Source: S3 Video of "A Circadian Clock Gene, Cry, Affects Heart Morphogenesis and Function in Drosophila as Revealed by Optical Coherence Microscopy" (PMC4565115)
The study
The authors use optical coherence microscopy (OCM), a label-free method that forms images from backscattered light, to follow the heart of living Drosophila from larva through pupa to adult. They measure heart structure and function at each stage, and test what silencing the circadian clock gene dCry by RNAi in heart and mesoderm does.

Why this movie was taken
It is one of a series of recordings at successive stages, part of the basic description of the heart. This one is an early pupa (pupa day 1, 16 h), imaged across the heart at abdominal segment A7. The genotype is not stated for this file; it is probably the control (24B-GAL4/+). Top: greyscale transverse OCM view over time (M-mode, 2D + time), no dye or fluorescent marker. Bottom: plot of heart chamber area (µm²) against time (s), drawn as the movie plays; the red asterisk marks the current frame. The time axis covers about 6.2 s. M-mode images were acquired at 128 Hz; the movie has 399 frames. No scale bar.

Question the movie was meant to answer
What does the heart do over several seconds at this stage, and how does its chamber area change with time?

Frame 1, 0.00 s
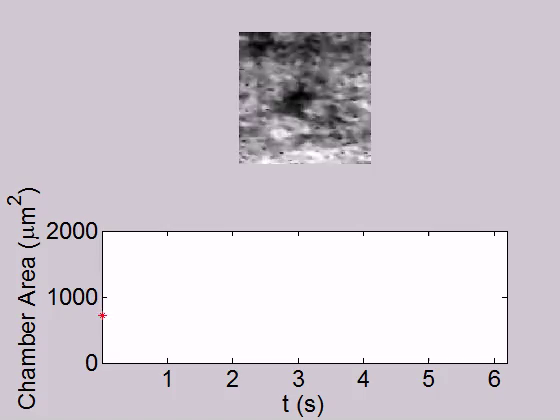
The heart here is the fly's dorsal vessel, a tube of paired cardiomyocytes just under the dorsal cuticle. In larvae its wide posterior chamber takes in hemolymph through valved ostia and pumps it forward through the aorta into the open body cavity. The beat is myogenic: pacemaker activity triggers calcium entry, the circular myofibrils shorten and the lumen narrows, then the tube relaxes and refills, helped by alary muscles and suspending tissue. At 16 h of pupal life this is probably still the larval heart, near the start of remodelling. Other work shows that the A6–A7 cardiomyocytes are later lost while the former aorta becomes the adult heart, and that beating slows early in metamorphosis and pauses for a time. The recording tests whether A7 still beats, how regularly, and how far it empties.

The lumen is open in this first frame, seen as a small, ragged, poorly scattering space because hemolymph returns little light, with brighter tissue around it, probably including fat body below. The chamber measures roughly 700 µm². The thin wall is not resolved against that tissue, and one time point cannot tell whether the heart is contracting, refilling or resting.

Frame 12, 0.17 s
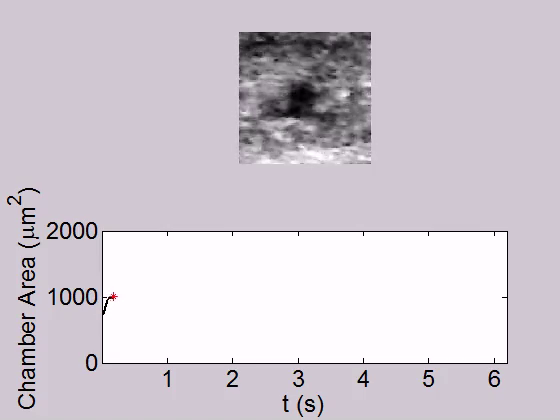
The heart at A7 is filling, so the first frame caught it in a contracted or already re-expanding state. Chamber area climbs from about 700 to nearly 1000 µm² in the first 0.09 s, then almost levels off. The poorly scattering lumen enlarges and deepens over the same period, although speckle makes its outline less reliable than the smooth area trace.

A fast rise followed by a plateau fits the start of diastole. The cardiomyocytes are probably pumping calcium back into the sarcoplasmic reticulum through SERCA, which lets the circular myofibrils release. Stretched suspending tissue and alary muscles would then pull the wall outward and draw hemolymph in. Expansion would slow as that recoil is spent. Hemolymph pushed in from a neighbouring contracting segment could also widen the tube, and a single cross-section cannot separate the two. One expansion shows that the wall still moves at this stage, but not yet that it beats rhythmically.

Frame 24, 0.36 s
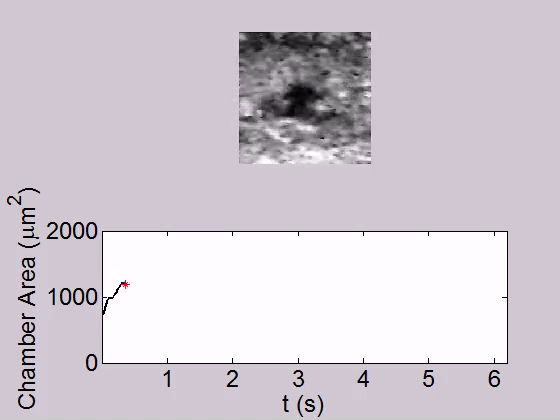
The heart at A7 keeps filling, in a second and slower step: chamber area climbs from about 1000 to 1220 µm² by 0.33 s, at roughly half the rate of the first rise, then flattens near 1200 µm². The earlier plateau was therefore only a pause, and my suggestion that recoil was already spent came too early. The chamber is now about 1.6 to 1.7 times its area at the start. The poorly scattering lumen seems to spread sideways along its ventral edge more than it deepens, though the speckled border makes this uncertain.

Two steps could mean that the relaxing wall springs open first, and that hemolymph entering through the ostia or from a neighbouring segment then distends it further. Uneven relaxation of the paired cardiomyocytes, or a tracing error on the ragged outline, could give the same shape. The slight dip at the end is too small to call the start of contraction.

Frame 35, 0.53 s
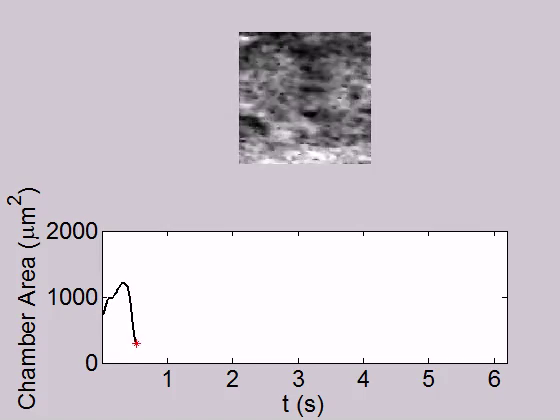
The heart at A7 contracts, the first systole of the recording. Chamber area falls from its peak near 1220 µm² to about 300 µm², a loss of roughly three quarters. The fall starts gently, is steepest from about 0.41 to 0.48 s, then slows. The poorly scattering lumen first narrows to a rim around a small, strongly scattering body, then shrinks to faint remnants. That body could be wall folding inward, an ostial lip or hemocytes. The small dip in the last note was therefore probably the onset of contraction, and since 700 µm² is well above this level, the movie probably opened with the chamber already refilling.

So steep a collapse suggests active shortening: calcium entering the cardiomyocytes, with release from the sarcoplasmic reticulum, would engage the circular myofibrils around the tube almost together. Slowing near the end fits little blood left to expel. The cross-section cannot show which way hemolymph leaves.

As the lumen closes, tissue flanking the heart shifts toward the cuticle, and poorly scattering zones appear dorsal to the tube and at one ventrolateral side. They may be hemolymph spaces opening around the narrowing tube, or tissue pulled through the plane.

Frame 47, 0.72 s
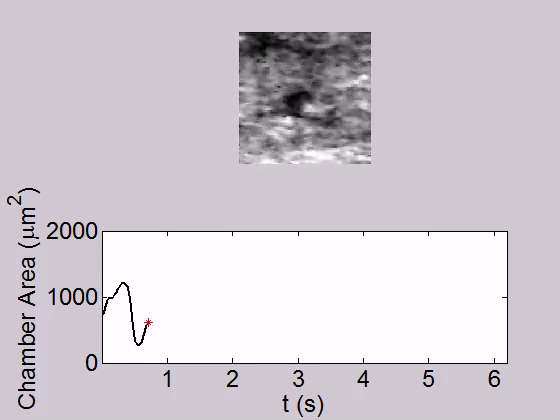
The heart at A7 passes end-systole and begins its second filling. Chamber area bottoms out near 270 µm² at about 0.56 s, so the contraction removed nearly 80% of the peak area. The area stays close to that minimum for only about 0.06 s, although the lumen looks shut in the section for roughly 0.15 s. It then widens to roughly 620 µm² as a compact, poorly scattering lumen reopens. The cardiomyocytes thus hold their contraction only briefly, probably because they clear their calcium promptly.

Even at its fastest, the refilling is about half as fast as the collapse. That fits active shortening followed by relaxation and recoil, with hemolymph probably entering through the ostia. The strongly scattering body lies at the dorsal edge of the closed heart, then moves ventrally, and the lumen reopens beside it as a crescent. The expansion slows slightly at the end, perhaps the start of another two-step filling.

The ventrolateral zone disappears as the lumen returns, while the dorsal one has only partly faded. This reciprocal change favours spaces around the tube that open in systole and close in diastole, though tissue moving through the plane remains possible. A second filling points towards a repeating beat, but one full cycle cannot establish regularity.

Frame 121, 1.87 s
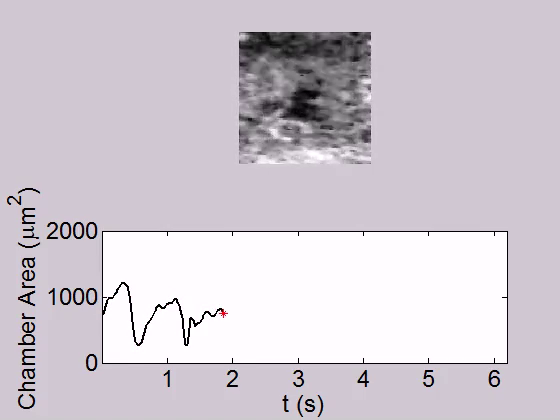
The heart at A7 completes a second beat and is now at the end of its third filling, so it contracts repeatedly at this stage. Chamber area reaches only about 980 µm² at 1.13 s, then collapses to about 270 µm² at 1.29 s. The two end-systolic points are roughly 0.73 s apart, near 80 beats per minute, though one interval cannot establish regularity.

The cardiomyocytes close the lumen to about the same minimum from a smaller starting area, so shortening looks preserved while filling falls. The current filling has wavered between about 570 and 820 µm² since 1.4 s. Less hemolymph return, residual wall tone or movement through the plane could each limit it.

The area trace rebounds from 270 to about 690 µm² in under 0.1 s, but the lumen itself shows no such jump: only a small ventral patch is open at first, and it grows gradually into a crescent. The rebound is therefore probably a tracing error, perhaps from including a space outside the tube. Poorly scattering zones dorsal and ventrolateral to the tube again appear around systole, supporting spaces that open as it narrows. Area has just turned down from 820 µm², close to one beat interval after the last contraction began, so a third systole may be starting although the lumen is still open.

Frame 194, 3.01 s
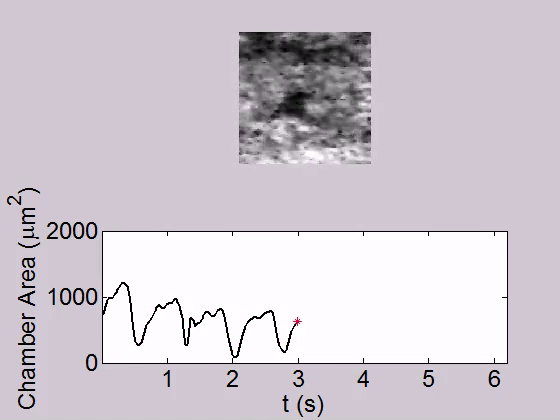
The heart at A7 is beating regularly: it completes its third and fourth contractions and is now in its fifth filling, near 630 µm². End-systolic points at about 0.56, 1.29, 2.03 and 2.78 s lie 0.73 to 0.75 s apart, near 80 beats per minute, which fits a steady myogenic pacemaker. The lumen shuts at the same point in each cycle.

Peak area falls from 1220 to 980, 820 and 790 µm², so the decline is levelling off. Because the beat interval barely changes, shorter filling time is unlikely. Lower hemolymph return, residual wall tone or drift of the section remain possible. The cardiomyocytes still narrow the lumen strongly, to about 90 and then 170 µm².

The last two refillings are smooth, and their fastest parts run at roughly two-thirds to three-quarters of the speed of the collapses before them, as expected if active shortening is followed by slower relaxation and recoil. The strongly scattering body again lies dorsally at closure and moves ventrally as the crescent-shaped lumen reopens. The dorsal and ventrolateral zones reappear in both systoles, and the ventrolateral one fades first.

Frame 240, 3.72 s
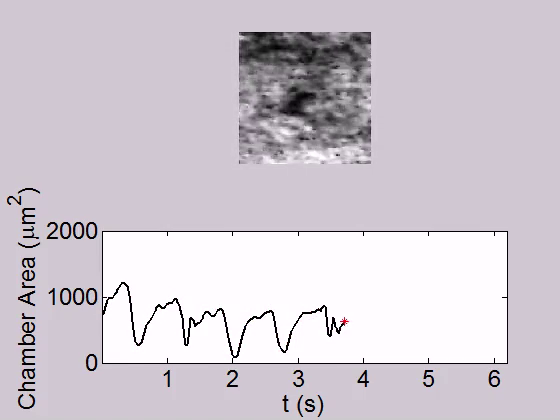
The heart at A7 completes its fifth contraction and is refilling, at about 630 µm². The preceding filling levels off near 770 µm² by about 3.15 s, then creeps up to about 860 µm² at 3.41 s. This peak is slightly above the last two, so the decline in filling has stopped, which argues against a steady loss of hemolymph return or continuous drift of the section.

The trace falls to about 410 µm² at 3.49 s, rebounds to about 690, then dips again to about 460 near 3.62 s. The cardiomyocytes nevertheless make one contraction, not two: the lumen closes once, at about 3.49 s, on the pacemaker's previous interval, and by the second dip it is already reopening as a crescent. Spaces dorsal and ventrolateral to the heart are prominent at closure, as before. At the rebound, near 3.54 s, a small poorly scattering patch lies along the ventral side of the still largely closed heart. Similar patches appeared just after earlier closures without raising the area so much, so the tracing probably joined this one to a neighbouring space, exaggerating the rebound and hiding a deeper closure. Uneven relaxation of the cardiomyocytes is possible but less likely.

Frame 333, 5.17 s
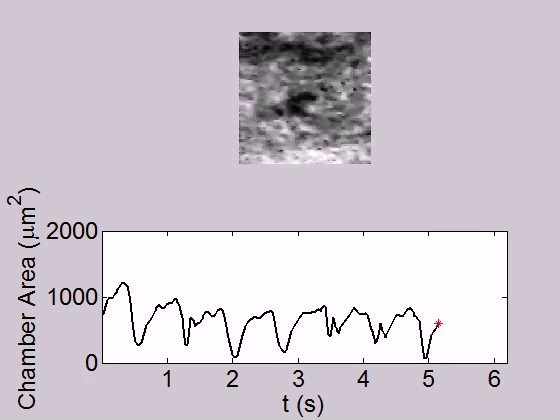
The heart at A7 completes its sixth and seventh contractions and is refilling again at about 600 µm², almost the same area and phase as two beats ago. Pacing has held: the clear end-systole at 4.95 s falls three beats after the one at 2.78 s, so the mean interval is still about 0.72 to 0.73 s. Both fillings peak near 830 µm², close to the two or three before them and still below the first.

The sixth systole is again split in the trace, with dips to about 310 µm² at 4.18 s and 400 µm² at 4.33 s. The lumen closes only once, near 4.22 s, between the two dips, and the ventral patch opens at the rebound. This strengthens the reading of a single beat with a disturbed tracing.

The seventh is clean and empties the section by about 90%, to roughly 75 µm², so the cardiomyocytes can still shorten fully. Its traced area eases down from 4.70 s before collapsing after about 4.86 s, but the lumen in the section stays open until about 4.80 s and then shuts as abruptly as in other beats. The slow start is therefore more likely a tracing difference than uneven activation. Dorsal and ventrolateral spaces appear with closure and fade during refilling, as before.

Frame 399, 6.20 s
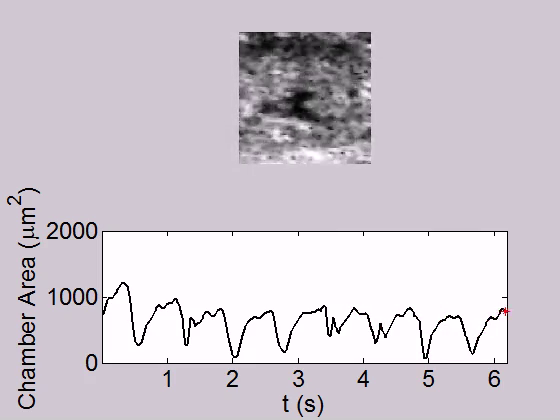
The heart at A7 completes its eighth contraction and is near the end of its ninth filling as the recording closes. End-systole falls at about 5.67 s, 0.72 s after the last, so the eight beats average about 0.73 s, near 82 per minute. At 16 h of pupal life this segment still has a steady, probably myogenic, rhythm, with no pause in these six seconds.

The cardiomyocytes take the chamber from about 720 to 150 µm², an emptying of nearly 80%. The traced fall is more gradual than in the seventh beat, but the lumen in the section shuts just as quickly and at the same phase, so the speed of contraction has probably not changed. Refilling to about 680 µm² takes roughly 0.27 s. Filling pauses near 6.0 s, then steps up to about 830 µm² as the lumen spreads to one side, as it does late in most fillings. Late hemolymph entry could explain this. Since 1.8 s, peaks have varied between about 720 and 870 µm², so filling fluctuates from beat to beat while the rate holds.

Dorsal and ventrolateral spaces again open with systole, the ventrolateral one fading first. The final small dip is too slight to call a ninth contraction.

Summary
The heart at A7, probably still the larval tube, works as a myogenic suction-and-squeeze pump. Its cardiomyocytes shorten around the lumen, then relax, while recoil of suspending tissue probably helps draw hemolymph back in. The recording opens during filling, with chamber area rising from about 700 to 1220 µm² by 0.33 s. Eight contractions follow, with closures near 0.56, 1.29, 2.03, 2.78, 3.49, 4.22, 4.95 and 5.67 s, and the movie ends late in the ninth filling.

Intervals stay close to 0.73 s, so the pacemaker is steady, and the lumen shuts quickly at the same phase in every beat. Peak area falls to about 800 µm² by the third and fourth fillings, then varies between 720 and 870 µm². Cleanly traced contractions remove roughly 75–90% of the area. The split dips near 3.5 and 4.25 s, and the abrupt rebound near 1.35 s, have no counterpart in the lumen, which closes once per beat and reopens gradually, so they are probably disturbed tracing. Poorly scattering spaces dorsal and ventrolateral to the tube open around systole and fade during refilling, the ventrolateral one first.

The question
The A7 heart beats rhythmically at about 82 per minute, with no pause in six seconds. Its chamber area cycles from about 720–1220 µm² at the end of filling to about 75–270 µm² in clean systoles. The movie answers this clearly for rhythm: the completed trace at 6.20 s shows the cycles, and the kymograph independently shows eight evenly spaced closures. It answers only partly for area, because the ragged outline makes the second, fifth and sixth beats unreliable; the trace at 3.72 s shows one split dip. In the same series, the L3 recording at A7 beats at about 300 per minute and swings between roughly 1500 and 10,000 µm², while the pupa day 2 recording, at A1, shows no rhythmic closure. That fits slowing before arrest, but these are single recordings, probably of different animals, and the last is at another segment. One section cannot show flow direction or volume pumped, and this movie cannot show any dCry effect.

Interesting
1. A strongly scattering body appears inside the lumen as it collapses, surrounded by a poorly scattering rim. It lies at the dorsal edge just after closure, moves ventrally within about 0.1 s, and lingers there for about 0.2 s while the lumen reopens beside it as a crescent. It could be an ostial lip, a fold of contracting wall or hemocytes. Its repetition in all eight beats is clear, its identity unknown. Fluorescent cardiomyocyte and hemocyte markers with fast volumetric imaging would separate these.

2. Tissue dorsal to the heart becomes poorly scattering at every systole, starting before full closure, while flanking tissue shifts toward the cuticle and deep ventral tissue stays still. Hemolymph spaces may open as the tube narrows, or tissue may be pulled through the plane. I am confident of the timing and moderately so of spaces. Tracer in the hemolymph and neighbouring sections would test this.

3. Filling drops over the first three fillings without a rate change, and the lumen is less uniformly dark from the third filling onward. Lower hemolymph return, residual tone or a shifted section could explain it; my confidence is low. Longer recordings at several segments with calcium imaging would help.

